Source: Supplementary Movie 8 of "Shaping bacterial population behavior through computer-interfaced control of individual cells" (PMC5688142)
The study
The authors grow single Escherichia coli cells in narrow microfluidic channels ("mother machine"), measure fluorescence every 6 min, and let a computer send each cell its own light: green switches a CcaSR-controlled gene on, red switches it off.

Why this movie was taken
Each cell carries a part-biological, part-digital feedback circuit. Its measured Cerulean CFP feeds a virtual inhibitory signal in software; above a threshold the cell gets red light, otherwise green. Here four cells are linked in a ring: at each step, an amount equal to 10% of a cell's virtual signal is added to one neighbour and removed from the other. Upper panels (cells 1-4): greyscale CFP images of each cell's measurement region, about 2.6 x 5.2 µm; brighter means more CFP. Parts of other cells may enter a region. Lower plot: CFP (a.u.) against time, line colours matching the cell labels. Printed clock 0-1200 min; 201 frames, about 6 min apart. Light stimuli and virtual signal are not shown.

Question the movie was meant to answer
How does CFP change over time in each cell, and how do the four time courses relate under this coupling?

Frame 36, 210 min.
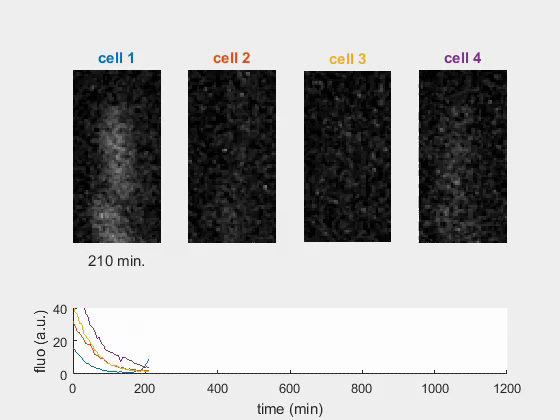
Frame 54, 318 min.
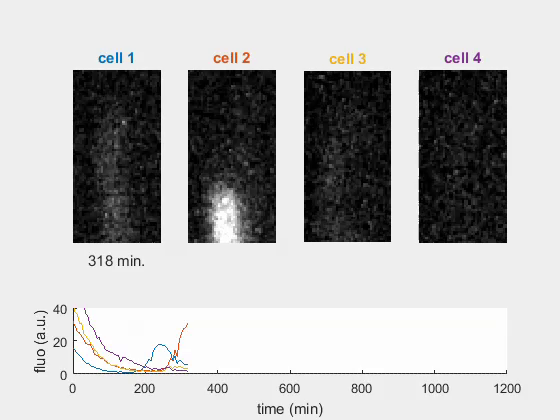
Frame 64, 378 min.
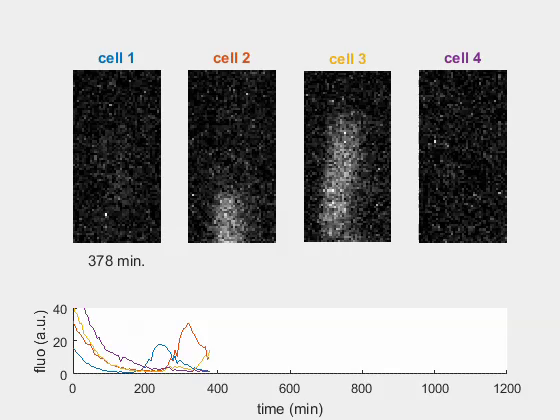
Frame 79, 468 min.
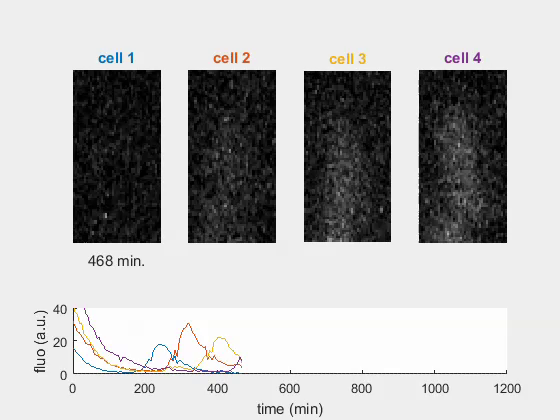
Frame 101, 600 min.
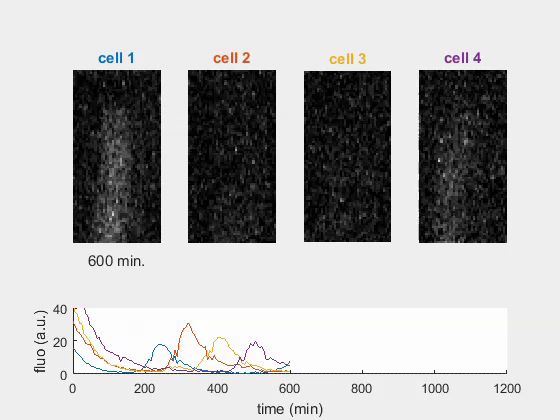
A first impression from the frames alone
The ring may settle into a slow quarter-cycle wave because of how the coupling adds and subtracts signal. Seen: pulses start in the order 1, 2, 3, 4 for three rounds, with about 360-420 min between most onsets. Cell 4's last interval is shorter and tentative. Each step is roughly a quarter cycle, against about 200 min for the whole cycle in the uncoupled companion recording. Inference: adding one neighbour's signal and removing the other's gives zero net transfer if all cells are in phase or alternate. With quarter-cycle steps, the net transfer is largest and falls a quarter cycle out of step with the cell's own signal, so to first order it shifts timing rather than strength. If an earlier-firing cell removes inhibitor from the next cell and a later one adds inhibitor to the previous cell, each cell is released in turn and then held back longer, which slows the cycle. Slow delayed feedback usually passes low frequencies better, which could select this wave over the reversed one. The movie does not state the transfer direction.

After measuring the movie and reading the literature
Ring coupling slows four bacterial clocks into rotation
Four computer-linked bacteria switched a gene on one after another at about half the pace of unlinked ones, and a reconstruction from the movie suggests that the linking rule, which removes a "stop" signal from the next cell and adds it to the previous one, times each cell's turn.

Each cell makes CFP, the computer turns CFP into a virtual "stop" signal, and the cell gets red light when that signal exceeds a threshold. Movie 8 links four such cells in a ring. No experiment varied or reversed the link, so cause is inferred.

The observation holds. All 11 main CFP peaks run 1-2-3-4: 246, 318, 408, 504 min, then 636, 708, 798, 912, then 1014, 1074, 1170; one weak early cell 3 pulse breaks the order. The median interval is 390 min, against 195 in the uncoupled movie, 186 in the positive and 222 in the negative. The uncoupled comparison is not clean: signal removal was 16% per step here and 20% there, and these cells express more strongly.

The first reader lacked the transfer direction. The supplement prints the matrix: with the paper's S·T, each cell removes inhibitor from the next and adds to the previous, as the reader supposed. The arrows in Fig 5g, read as addition, point the other way. I rebuilt the virtual signals from measured CFP. With the printed matrix, predicted light response follows CFP production at mean r=0.86; reversed, -0.37; uncoupled, 0.30; other ring orders at most 0.16. Three of three companion movies are best explained by their own coupling. In four of four cells, net transfer trails the cell's own signal by 72-114 min, though loosely in cell 4. Without transfer, cell 4 would have been released 96-138 min sooner and cell 1 108-114 min sooner after its first pulse; cell 2 shifts less and cell 3 is mixed.

Simulations used the published light model with rates fitted to this movie. The lower removal rate alone moves the period from 225 to 246 min; 10% transfer takes it to 392, then it levels off. Reversal reverses the wave in 8 of 8 runs, at 396 min. Against this, weaker cells slow less (279 min) or unreliably, equal noiseless cells stay in phase in 5 of 8 runs, and the best light delay was 24-30 min rather than the published 12.

One part fails. In the linear loop the fast, reversed wave has the larger gain, so low-pass filtering does not explain why the slow wave wins. That remains unexplained.

The paper reports the quarter-period pattern and plots the traces; I found no statement of the longer period or its mechanism. Two of three plotted asymmetric groups show the slow order; one is irregular. Rotating patterns in oscillator rings are known. This is a modest, largely explained extension of a published demonstration, with a probable mismatch between schematic and matrix.

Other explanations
1. Lower removal rate (d=0.16 instead of 0.2). It contributes: simulation 225 to 246 min, linear 202 to 213 min. In the model at d=0.2 with 10% transfer the period is 342 min, so the lower rate also adds to the coupled slowing. Too small alone and cannot set the order. As main cause 0.04. A matched d=0.16 uncoupled recording was not found.
2. Stronger-expressing cells oscillate more slowly. It contributes little uncoupled (210 min with Movie 5 rates, 225 with Movie 8 rates) but strongly amplifies the coupling effect (279 against 392 min). As main cause 0.07.
3. The order is inherited from staggered starting CFP (cell 1 lowest, cell 4 highest). The starting order matches and may fix which cell leads. Random starts with noise still converge to the same handedness in simulation (8 of 8), and the uncoupled reconstruction predicts production poorly (0.30). As whole explanation 0.03.
4. Transfer in the direction of the Fig 5g arrows, if an arrow means adding S to the cell it points at: reconstruction r -0.37. 0.02.
5. Display, tracking or neighbour contamination: panels and plot agree; cell 2 sits low and jumps, affecting amplitude more than timing. 0.01.

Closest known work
Nearest opened: PMC5688142 (source): same data, quarter-phase wave and matrix; no period shift or mechanism found. What is left as new is the slowing, its reconstruction-based explanation, and the schematic/matrix mismatch.
PMC6413906 (passages opened): twisted states, where phase rises linearly round a ring of phase oscillators. Same kind of pattern; differs as theory with nonlocal coupling and no add/remove rule or gene circuit.
PMC3210122 (passages opened): phase reduction of interacting delay-induced oscillators; a suitable theory frame, but a different (neural) model.
Not opened, listing only: PMC7509427 (spatio-temporal patterns in coupled synthetic gene oscillators), PMC11388350 (nonreciprocal synchronization in embryonic oscillators), PMC8463601 (Cyberloop, computer-simulated controllers in yeast).
That phase-lagged coupling changes collective frequency is background oscillator theory, not tested here. Nine searches listed no paper explaining this slowed period; that is a limited search.

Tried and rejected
Colour-only digitising of the plotted curves confused the orange and yellow lines, so panel intensity was used. First simulations with the table dilution rate (0.0104/min) gave the right phase and handedness, with shorter periods; equal low rates with 0.018/min dilution gave mixed phases and no reliable slowing. Rates were then fitted to the movie, so the 392-min agreement is not an independent prediction. Clamping the virtual signal at zero hardly mattered (0.853 against 0.859). CFP baseline shifts of -1 to +1.5 left r at 0.78-0.87. Method check: 3 of 3 companion movies scored best with their own stated coupling among five tried, sometimes narrowly (uncoupled 0.67 against 0.51 for negative; positive 0.76 against 0.60 for none; negative 0.59 against 0.26). The linear low-pass argument failed.

